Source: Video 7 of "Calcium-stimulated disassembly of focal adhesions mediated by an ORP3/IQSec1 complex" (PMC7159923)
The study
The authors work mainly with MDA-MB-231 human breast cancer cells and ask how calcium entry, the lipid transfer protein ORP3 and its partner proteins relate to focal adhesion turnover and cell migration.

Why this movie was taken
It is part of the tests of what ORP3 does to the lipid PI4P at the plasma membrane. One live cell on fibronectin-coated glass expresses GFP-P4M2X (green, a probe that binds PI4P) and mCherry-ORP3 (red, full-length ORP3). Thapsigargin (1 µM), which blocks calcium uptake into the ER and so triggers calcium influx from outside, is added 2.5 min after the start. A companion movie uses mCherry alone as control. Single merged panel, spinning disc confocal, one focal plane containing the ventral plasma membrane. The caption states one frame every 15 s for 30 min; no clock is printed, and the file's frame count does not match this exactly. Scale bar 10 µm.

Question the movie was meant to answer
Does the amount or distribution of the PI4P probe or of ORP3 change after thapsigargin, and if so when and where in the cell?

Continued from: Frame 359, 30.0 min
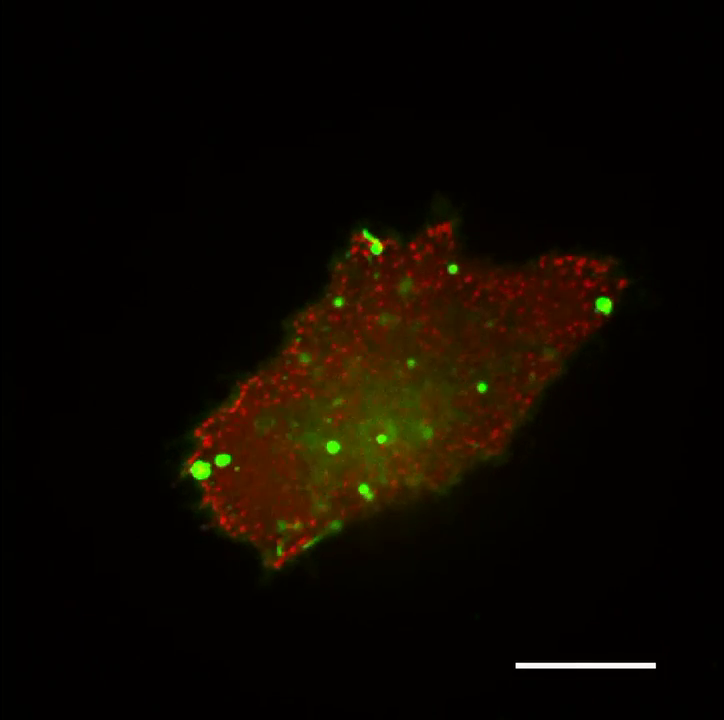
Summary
ORP3 can bridge ER and plasma membrane through VAP and phosphoinositides, and moves from cytosol to these contacts on calcium influx (PMC8264513); it could carry PI4P to the ER, where Sac1 degrades it. Before thapsigargin (2.5 min), PI4P probe filled the plasma membrane and ruffling margins, while ORP3 was diffuse. Ventral probe patches enlarged by 4.2 min without visible ORP3 recruitment. First ORP3 spots appeared in the narrow upper lobe at 4.4-4.9 min and reached other margins by 7.3-8.4 min, as the probe rim thinned. Both changes strengthened at 9.0-10.1 min. ORP3 puncta spread across the ventral surface from about 12 min, levelled off by about 18 min and persisted to 30.0 min. They are probably ER-plasma membrane contacts: in the companion GFP-ORP3/STIM1 movie, ORP3 and STIM1 puncta rise together after the drug. The probe rim never recovered, whereas a pool beside the nucleus, probably Golgi, largely survived. Probe-bearing bodies multiplied, moved, tubulated and appeared to merge, probably as endosomes. The cell edge meanwhile drew back.

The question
Yes, both change. ORP3 goes from diffuse to peripheral puncta (10.1 min), then margin and ventral puncta (14.0-30.0 min). Probe starts leaving the rim at about 6-8 min; half the rim signal is gone by 9.8 min and about 70% by 14 min, after which it stays flat. In two companion cells with mCherry alone, the rim stays nearly constant and the total probe signal does not fall, so bleaching or thapsigargin alone is unlikely to explain the loss, and extra ORP3 is probably needed. Phospholipase C alone fits poorly for the same reason, if calcium rises equally. What ORP3 does is less settled: it may extract PI4P or compete with the probe for it. In other, unstimulated cells ORP3 did not speed PI4P clearance from the plasma membrane (PMC10491111), so calcium-driven recruitment may be required. One ORP3 cell and two controls are a small sample.

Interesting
1. Probe-rich bodies accumulate as the rim fades, some tubulating or rounding after apparent fusion; no comparable build-up is visible in the control cells. In other work, P4M released from the plasma membrane moves onto Rab7 compartments (PMC11099152), so freed probe may reveal late-endosomal PI4P; internalised membrane is the alternative. Relocation is clear; identity is uncertain. Test with Rab5, Rab7 and dextran, a PI4P-binding-dead probe, and PI4K2A depletion.

2. ORP3 stays clustered after most plasma membrane probe has gone. Its retention may need only a little PI4P, or rely on PI(4,5)P2, VAP or continued calcium entry. Persistence is clear; mechanism is a guess. Test by removing external calcium late, mutating the PH domain or FFAT motifs, and recruiting a PI4P phosphatase.

3. Ventral probe patches merge by 4.2 min, before visible ORP3 clustering, and the mCherry-only cells do the same while also shrinking in area. Extra ORP3 is therefore not needed; membrane folding during retraction or local PI4P synthesis could cause it. The shared timing is clear; the mechanism is a guess. Test with a neutral membrane marker, TIRF, PI4KA inhibition and vehicle addition.

